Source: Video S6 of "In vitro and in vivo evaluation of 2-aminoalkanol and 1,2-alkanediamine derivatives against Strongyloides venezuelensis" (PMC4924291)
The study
The authors test synthetic sphingosine-related aminoalcohols and diamines on infective third-stage larvae (L3) of the parasitic nematode S. venezuelensis in culture, and some of them in infected mice. Larvae came from cultures of infected rat faeces and were decontaminated; about 100 were put in each well of a 96-well plate with compound at 1, 10, 35, 70 or 350 µM, at 28 °C.

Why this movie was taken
It is part of the motility record for aminoalcohol 6 (2-(butylamino)hexadecan-1-ol), 72 h after treatment; companion videos show 24 and 48 h. Larvae are filmed with an inverted light microscope and a digital camera, with no stain or fluorescent marker described; the methods say movement was recorded after stimulation with natural light for 2 min. The movie seems to be edited from successive clips with printed labels: it opens on a title with "Untreated" and ends on "350 µM Aminoalcohol 6". Which other concentrations appear between is not stated. The first and last frames are dark, probably fades. Frame interval, playback speed and scale are not given.

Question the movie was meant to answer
How do larvae move after 72 h without compound and with aminoalcohol 6, and does movement depend on the concentration?

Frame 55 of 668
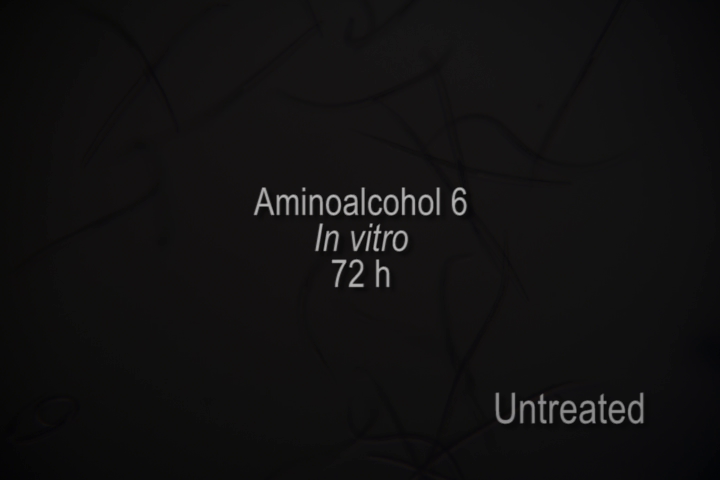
These are infective third-stage larvae of *Strongyloides venezuelensis*, the slender, non-feeding stage that seeks a host and enters through its skin. In nematodes generally, longitudinal muscles run beneath a tough, flexible cuticle and pull against pressurised body fluid. Excitatory cholinergic and inhibitory GABAergic motor neurons make one side contract while the other relaxes, so bends travel along the body. An infective larva pays for this movement from stored reserves, mainly lipid, so sustained motility reports on nerve, muscle, energy supply and body integrity together.

The experiment asks whether 72 h with aminoalcohol 6 stops that movement, and at what dose. The compound has a polar amino-alcohol head and a long hydrocarbon chain, like sphingosine, so it could plausibly disturb membranes or sphingolipid metabolism, but motility alone cannot identify the target.

The untreated larvae come first, as the baseline for survival and movement after three days without compound. Through the fade-in, several long, thin bodies lie across one another; some are gently arched, one is wavy, a few are nearly straight, and others are hooked or looped at the margins. These varied bends fit larvae caught at different phases of undulation, but a single frame cannot show that they are moving.

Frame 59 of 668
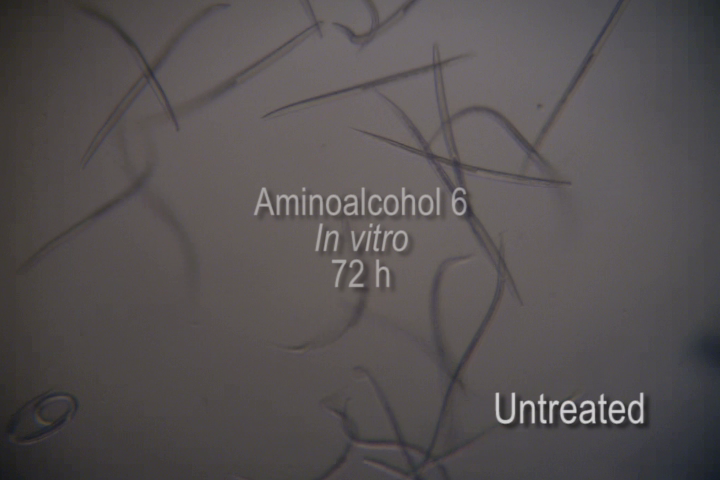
Some untreated larvae are actively bending, so their nerves and muscles still work after 72 h in culture. The largest change is in the larva below the crossed pair: its tightly hooked free end swings out into a long, gentle wave. The larva near the upper centre goes from a shallow arch to almost straight, and the arched one to its right swings its far end down. Near the centre, a larva curved one way now curves the other, as expected when contraction switches between the dorsal and ventral muscles. Neighbouring bodies stay in place, so fluid flow or stage drift cannot explain these local changes.

Activity is uneven. The crossed pair at the upper left and several of the straighter larvae barely change, and the coiled larva at the lower left stays coiled. Not every bend here is therefore a phase of ongoing undulation. The still larvae could be resting, as infective larvae often do to save reserves, or dead; this short interval cannot tell. Treated larvae must therefore be compared with a partly active baseline.

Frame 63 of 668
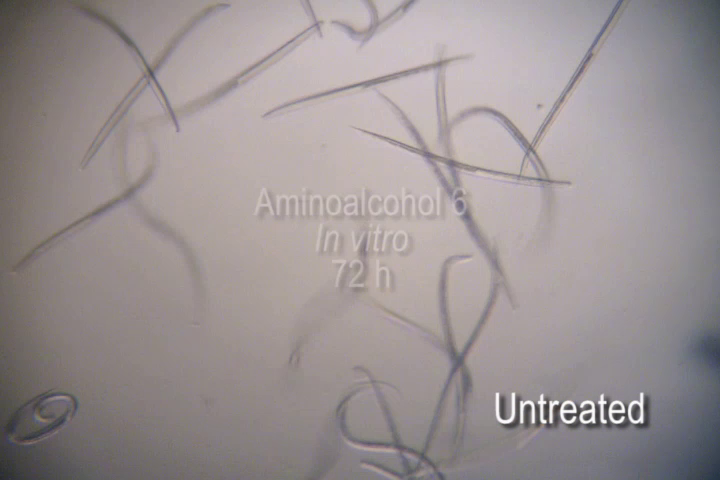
The active untreated larvae keep driving deep bends through their bodies, so their neuromuscular control and energy supply still support repeated contraction after 72 h. At the bottom centre, one larva sweeps its free end round into a broad, smooth hook, while the thin larva it crosses hardly moves. The central larva swings its curved end downward and smears, probably from fast motion, perhaps with some movement out of focus. To its right, another larva bends its lower half while its hooked tip stays close to where it was, and the arched larva above brings its far end down and inward.

These bends reshape the larvae without carrying them far over this short interval. Lack of grip need not be the reason: C. elegans swims in low-viscosity fluid with fast undulations longer than its body (PMC4277086). Few strokes, or contact with neighbours, could equally explain the small displacement.

The crossed pair, the coiled larva and several straight ones still hold their postures. That strengthens the case for an inactive subset, but quiescence and death remain indistinguishable.

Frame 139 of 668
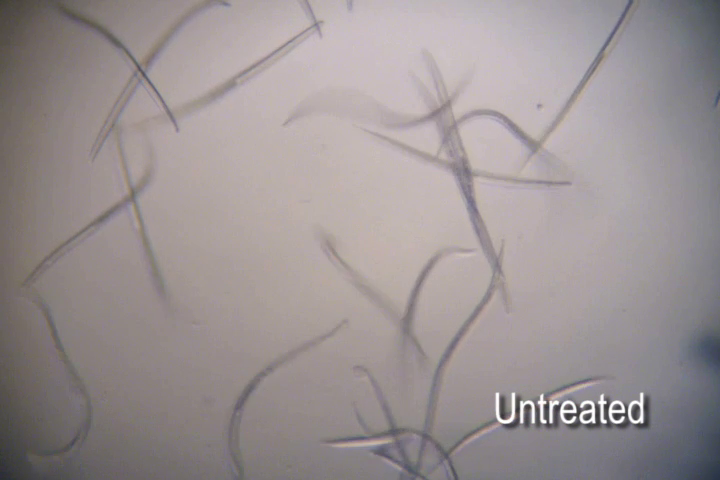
Untreated larvae go on bending through this stretch, and one that looked inactive proves to be alive. The coiled larva at the lower left loosens its loop, opens into an arch, curls tightly again and finally stretches into a long open curve. It therefore does not belong with the still larvae: its coil was a temporary, reversible posture.

The arched larva at the upper right alternates between a downward hook and an S-shape. Opposite bends along one body fit dorsal and ventral muscles contracting out of phase in different segments. The long larva beside it goes from nearly straight to a sweeping wave, and the one below the crossed pair repeatedly folds and extends. The central larva straightens, then bends into a broad arc, with a modest shift in position.

Even the left member of the crossed pair does not stay fixed. Its lower half flares outward, bows the other way and straightens again. The folding larva lies against it for part of this time, so the change could be its own slow bend or a push. Its partner and several straight larvae barely deform. Some may be resting, so brief stillness in treated wells will be weak evidence of death.

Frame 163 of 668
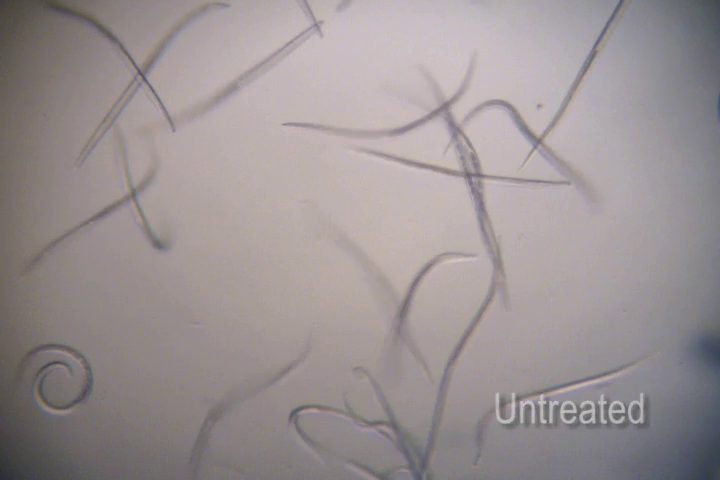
Untreated larvae keep switching between opposite postures, so contraction and relaxation are still coordinated along the body. The larva at the lower left holds its open curve, then winds into a C and tightens into a spiral of more than one turn. A coil like this probably needs contraction along most of one side while the other side yields. Since this larva has already coiled and uncoiled, the spiral looks like normal behaviour rather than paralysis.

The long larva at the upper centre arches upward, flattens, then sags the opposite way, as expected when activity passes between dorsal and ventral muscles. The larva below the crossed pair hooks its lower end and partly extends again.

The straight larva at the upper right swings aside, loses focus and returns, but it stays straight throughout. Its displacement begins as the arched neighbour hooks across its lower end, so it was probably pushed, and this says nothing about whether it is alive. The crossed pair shifts only slightly, possibly nudged by neighbours, and the nearly straight larva across the central bundle barely bends; the viability of all these larvae remains unresolved.

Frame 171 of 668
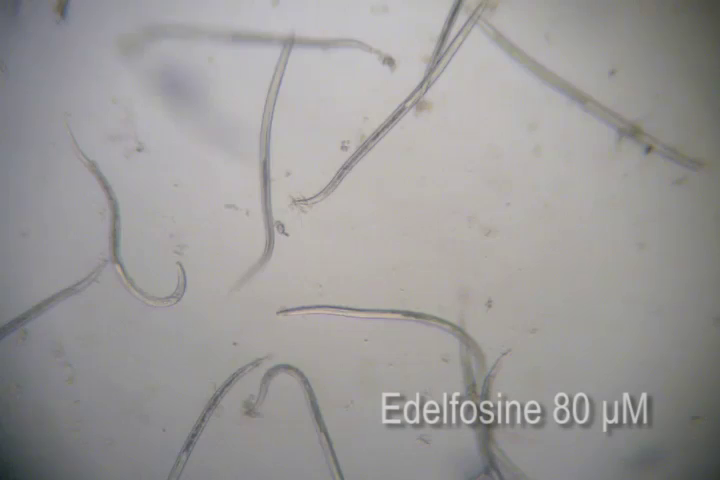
Untreated larvae stay active until their clip ends: the one at the lower left winds its spiral tighter, the one at the lower right goes from nearly straight to a smooth arch, and the long upper larva shifts its bend again.

The movie then cuts to different larvae in 80 µM edelfosine, so the new postures are not a response unfolding before us. Edelfosine is a synthetic ether lipid related to lysophosphatidylcholine, with a long alkyl chain and a charged head. In tumour cells it inserts into membranes and disturbs lipid rafts and mitochondria. Here it is probably a reference compound with a known amphiphilic action.

Many bodies are straight or gently curved, some with hooked ends, but one frame cannot show paralysis. Clumps cling to several tips and along one body. They could be culture debris that moving larvae would shake off, or material leaking from damaged bodies; this image cannot separate these.

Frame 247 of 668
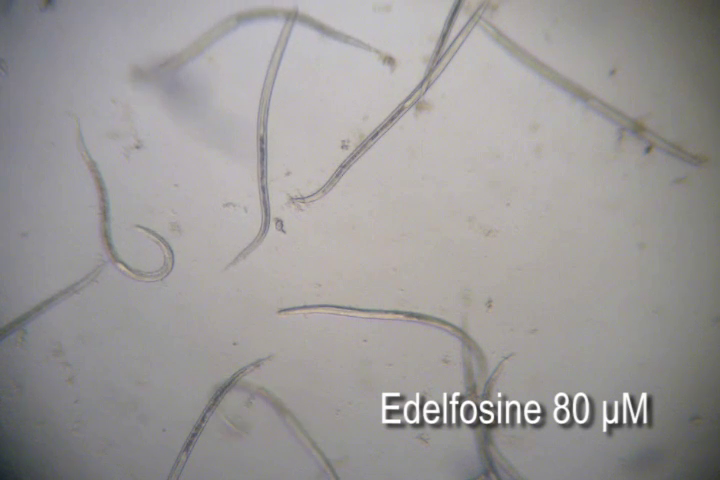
Edelfosine at 80 µM has not abolished movement: at least two of these larvae still make strong bends, so their nerves, muscles and energy supply still work. The larva along the top goes from nearly straight to arched, sags and hooks the opposite way, then arches again, as expected when dorsal and ventral muscles alternate. The larva at the bottom opens its hook and sweeps its free end across its neighbour. The one on the left slowly tightens its hook, suggesting weaker but persistent contraction.

The upright larva shifts and returns as the top larva swings against it, so part of its motion may be passive. The crossed pair, the long larva at the right and the arched one at the lower right hardly deform, but the untreated well also had still larvae.

The top larva's clumped tip stays nearly fixed while the rest swings, so the clump probably tethers it. That corrects my suggestion that moving larvae would shake such debris off.

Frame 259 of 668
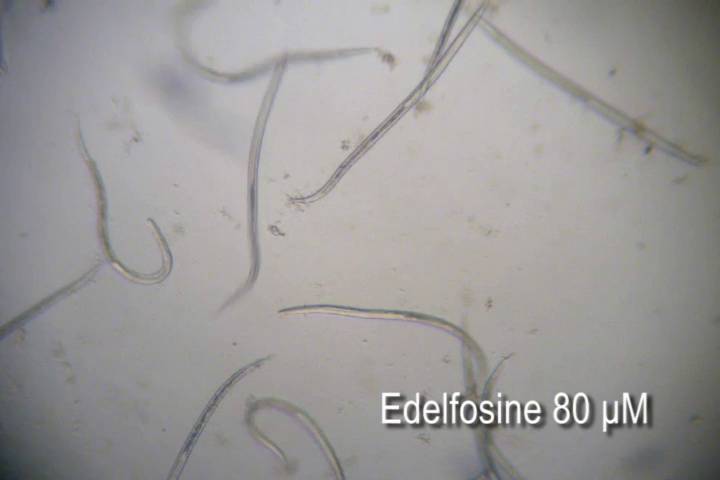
The top larva in edelfosine reverses its curvature again, so alternating contraction on opposite sides of its body persists at 80 µM. Its arch collapses into a sag while the free end curls up the other way, and the clumped tip stays put, which again fits a tether there.

As the sagging body comes down on the upright larva, that neighbour is carried lengthwise and keeps nearly the same shape, including the bend near its lower end. This strengthens the case that it is mostly being pushed, so its displacement should not be scored as motility.

The bottom larva draws its bent free portion away from its neighbour and holds a clear hook. The larva on the left, which had been tightening, now slightly opens its hook; its muscle can evidently relax as well as shorten, which argues against a fixed contracture. The crossed pair and the long larva at the right remain still, their viability unresolved.

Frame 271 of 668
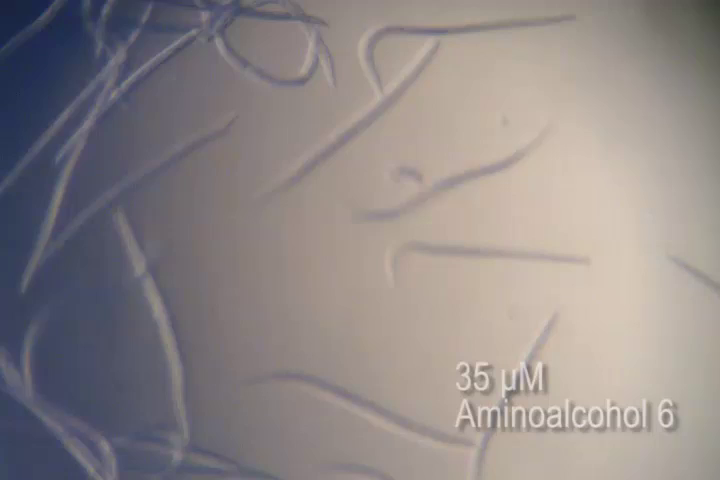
Larvae in edelfosine remain active until their clip ends. The left larva relaxes its inward hook into an open U, and the bottom larva draws its bent portion down and changes its curve, so some bodies still contract and relax at 80 µM. The tethered top larva rounds out its bend, while the crossed pair and the long right-hand larva stay still.

The movie then cuts to other larvae in 35 µM aminoalcohol 6. Several are nearly straight along most of their length, two of them with a sharp bend confined to one end, while others are wavy and one at the top is looped. Straight bodies could mean balanced or absent contraction on opposite sides, from rest, paralysis or death. The end hooks could be local contraction or a fixed posture. Untreated larvae also lay straight at times, so this single frame cannot show a drug effect, and the soft focus hides whether their internal organs are intact. The test is whether these bends change.

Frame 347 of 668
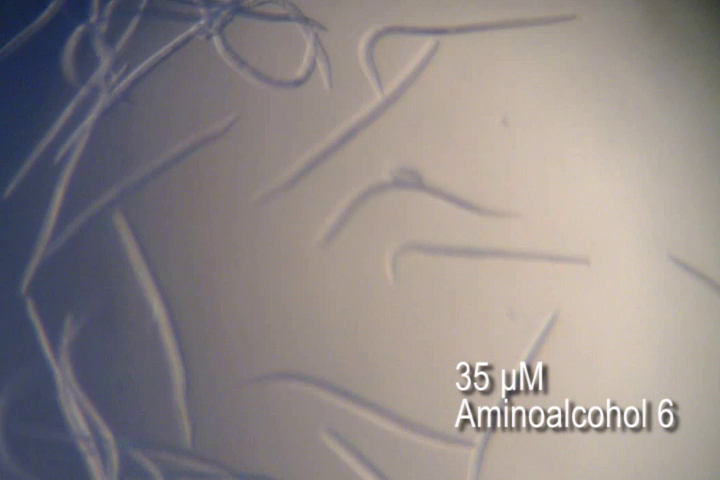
Aminoalcohol 6 at 35 µM has left some larvae with working, coordinated neuromuscular control after 72 h. The central larva closes into a deep upward-opening U three times at nearly even intervals, about 28 frames apart, passing through straighter, S-shaped phases between them and ending in the opposite arch. Such regular reversals need contraction and relaxation to alternate between opposite sides of the body, and they argue against complete paralysis or energy failure in this animal. It is not alone: a free body portion in the upper-left tangle curls and swings repeatedly. At the lower left, overlapping larvae lift and spread their free ends, while blurred bodies pass beside them, probably larvae swimming above the plane of focus. The larva at the bottom edge also shifts repeatedly.

Many others stay fixed: both larvae with a sharply bent end keep the same hook, and the straight ones near them and the long arched larva below hardly change. The hooks therefore look like held postures rather than passing bends, but rest, paralysis and death remain possible. Since the untreated well also had still larvae, this clip shows incomplete inhibition at most, and would need counts to show any.

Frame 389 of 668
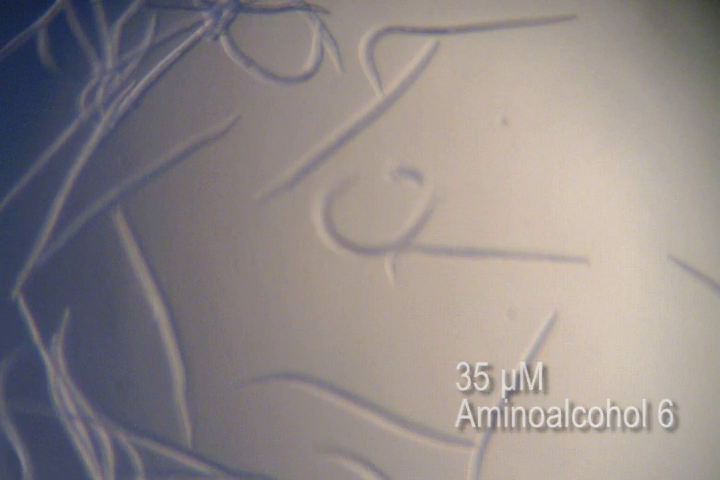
The central larva in 35 µM aminoalcohol 6 thrashes rhythmically rather than just twitching. It passes from an arch through a shallow wave into a deep, nearly closed C, opens out, arches again and returns to the C by almost the same route, about 29 frames after the first. A repeating sequence like this needs intact motor-circuit timing, dorsal and ventral muscles that still alternate, and enough energy for repeated contraction. The strokes also carry the larva: it moves sideways by roughly a tenth of its length from one C to the next, so the thrashing probably gives weak swimming thrust, although drift of this one body cannot be excluded. The small curved object above it stays put while the body swings away, so it is not part of this animal.

Larvae in the upper-left tangle also rearrange, and the one at the bottom edge swings and bends. The hooked larva keeps its exact posture as the thrashing body crosses it. It may be unresponsive to touch, but the two could lie at different depths. As the label fades, this dose still leaves vigorous and motionless larvae side by side.

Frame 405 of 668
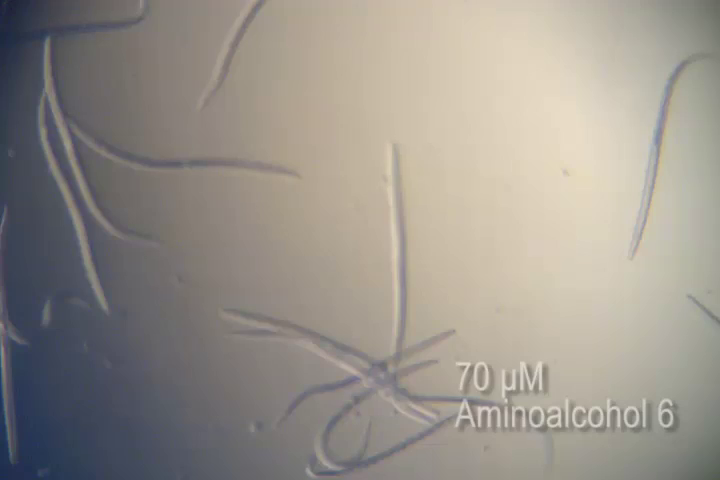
The central larva in 35 µM aminoalcohol 6 is still thrashing when its clip ends: its nearly closed C opens to a shallow U and then a low wave with one end arched the other way, so alternating contraction survives in this animal. Larvae at the bottom edge and lower left also shift, while the hooked larva beneath the thrashing body never changes.

The movie then cuts to different larvae in 70 µM. Most are straight or gently curved, the one in the upper corner has an abrupt, near right-angle bend, and at the bottom a narrow hook with a pointed tip overlaps another curved body, so the pair can pass for a single folded larva. Several bodies radiate from a shared crossing point, perhaps held together by sticky debris or simply entangled. If so, some could be pulled passively by an active neighbour.

The body outlines look continuous, with no obvious rupture, but internal damage cannot be judged at this resolution. Straight bodies also occurred without drug, so posture alone shows no dose effect; what matters is whether these larvae bend.

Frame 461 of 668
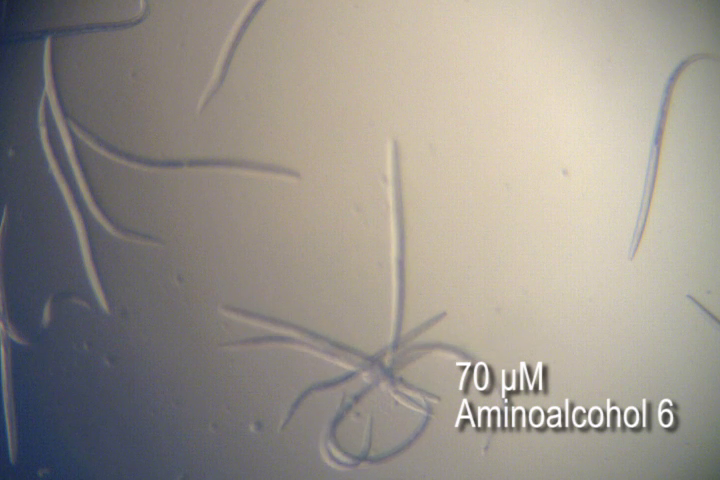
At 70 µM aminoalcohol 6, at least one larva can still make strong, coordinated bends after 72 h, so this dose has not paralysed the whole sample. On the right side of the tangle, a nearly straight free portion lifts into an S-shape, flattens outward, then curves down again. Opposite bends along one body need dorsal and ventral muscles to contract in different segments. Below it, a second active portion goes from a wide, upward-opening curve to a shallow arch the other way, then swings back into an open loop, so contraction alternates between its two sides as well. The narrow hook that it overlaps keeps nearly the same shape. Overlap and the label hide whether the two active portions belong to one animal.

The tangle's crossing point persists throughout, which fits entanglement or adhesion. Its straighter members tilt and separate slightly while largely keeping their shapes, so they are probably being pulled by the active neighbour.

Away from the tangle, the upper-left group, the sharply bent larva and the one at the top hold their postures. Movement looks more restricted here than in the untreated clip, but these few larvae cannot establish a dose effect, and stillness does not prove death.

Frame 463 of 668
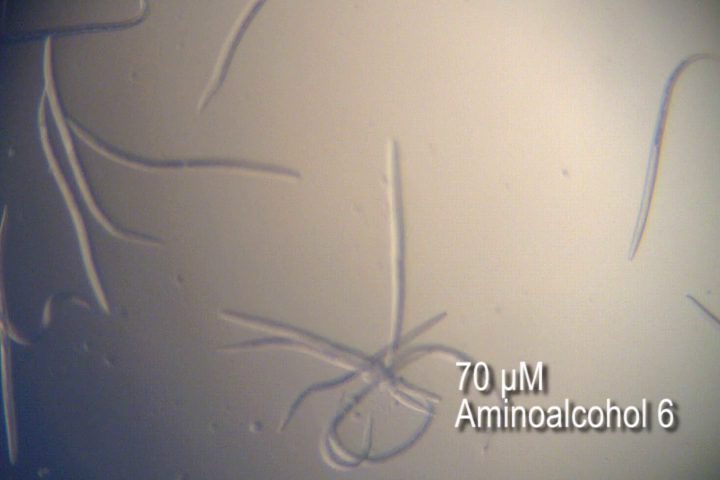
The larvae barely change over this very short interval, and what movement there is stays within the tangle at 70 µM. Its two left-hand members tilt slightly downward together while keeping their shapes, and the looped portion below shifts a little. Larvae outside the tangle stay in place, so this is not stage drift. It fits the active neighbour pulling on bodies joined at the crossing point, and says nothing about whether those bodies can contract themselves.

The pale curved pieces at the left edge are probably one S-shaped larva whose contrast fades where its body turns, rather than fragments of a broken animal. It holds this wavy posture, so the bends could be a pause between undulations or a fixed shape. Two frames are too few to tell rest from paralysis, so the evidence on dose is unchanged.

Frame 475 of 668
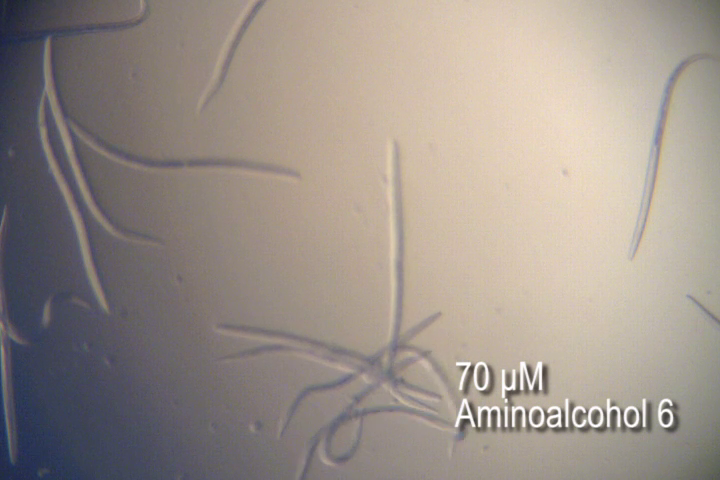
At 70 µM aminoalcohol 6, the active part of the tangle again reverses its bend, so alternating contraction of opposing body-wall muscles still works after 72 h. The lower body portion goes from a wide, upward-opening loop to a downward-opening arch, smearing briefly mid-swing and then nearly holding its new shape. So large and quick a reversal is hard to explain by passive drag. The free portion at the right curls down more steeply at the same time, and the two now converge beside the label, which suggests one folded animal without proving it.

The narrow hook stays put as the arch swings away from it, which shows cleanly that the hook belongs to a second body, one that does not take part in these swings.

The left-hand members tilt down with little bending, again consistent with being pulled, while the upright larva and those outside the tangle stay still. Activity at this dose therefore remains visible only in the tangle.

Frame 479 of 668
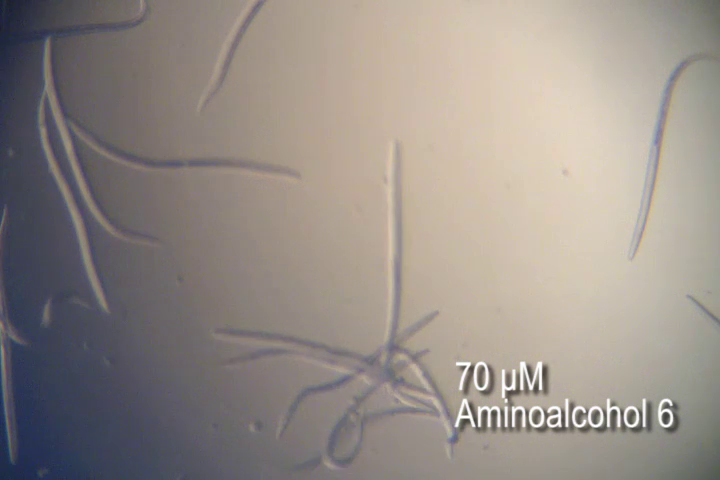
The active part of the tangle keeps changing its bend at 70 µM aminoalcohol 6, so its body-wall muscles are shortening and relaxing in sequence rather than locking after the last swing. The high arch of the lower body portion flattens, and its far end, which pointed steeply down, sweeps under the narrow hook to point outward. This probably leaves a shallow S-shape, as expected if a bend is travelling toward that end, although overlap with the hook hides part of the path.

The right-hand free portion swings inward and comes clear of the label, so the place where it meets the lower portion is now visible. Both run into a small dark knot with a thin point beyond it. That could be a sharp fold in one larva, or two larvae stuck together by debris, so my single-animal reading stays open.

The left-hand members only tilt slightly, and larvae outside the tangle stay still.

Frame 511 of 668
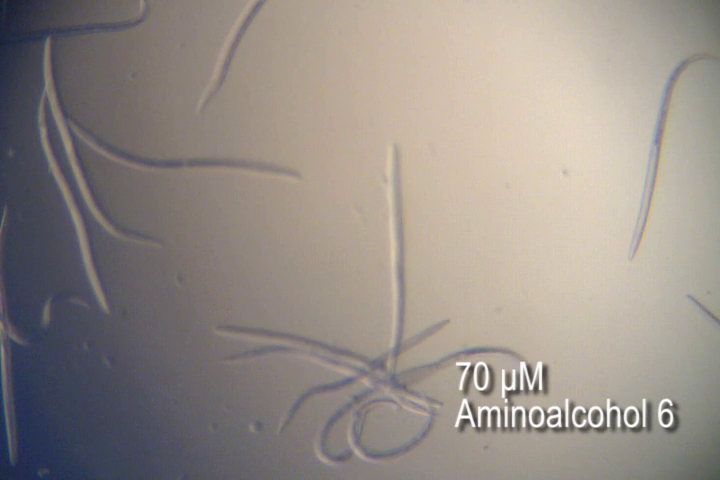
At 70 µM aminoalcohol 6, the active part of the tangle still goes from loose to tight bending, so contraction and release both persist after 72 h. The lower body portion swings back from its shallow S, opens into a wide loop and winds into a nearly closed ring. This probably needs sustained shortening along its inner side while the outer side yields. The right-hand free portion uncurls, lifts and stretches outward into a gentle wave, with its far end hidden by the label. Ghosted double outlines during the swings make the exact path uncertain.

The two portions part, and the dark knot where they had met swings off with the tip of the right-hand one, which argues against my sharp-fold reading. They may be two larvae, or two free ends of one animal held near the crossing point.

The upright larva and left-hand members shift only slightly, consistent with being tugged. Outside the tangle, the wavy larva at the left edge and the others keep their postures.

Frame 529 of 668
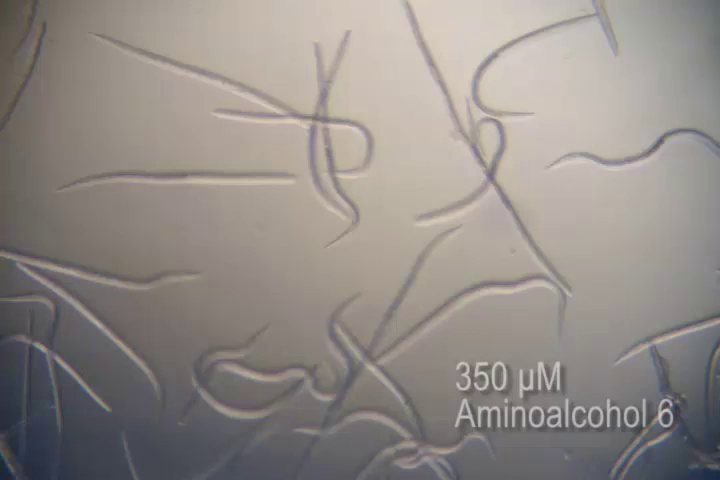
Larvae at 70 µM aminoalcohol 6 remain partly active until their clip ends. The tight ring holds briefly, then its outer curve blurs and seems to open while neighbouring bodies stay sharp, so the active portion is probably relaxing out of its coil. The group at the upper left keeps its shape to the end, leaving visible contraction confined to the tangle.

The movie then cuts to different larvae at 350 µM, the highest dose tested. Their postures are mixed: several bodies are nearly straight, one at the right is wavy, others are hooked or looped, and some overlap with a dark clump near the label. These bends could be phases of live undulation, or shapes held after paralysis or death, so bent bodies are no proof of life. Most outlines look continuous, which argues against widespread rupture of the cuticle, but a long-chain amphiphile could damage membranes inside an intact cuticle. The test is whether any larva reverses its bend.

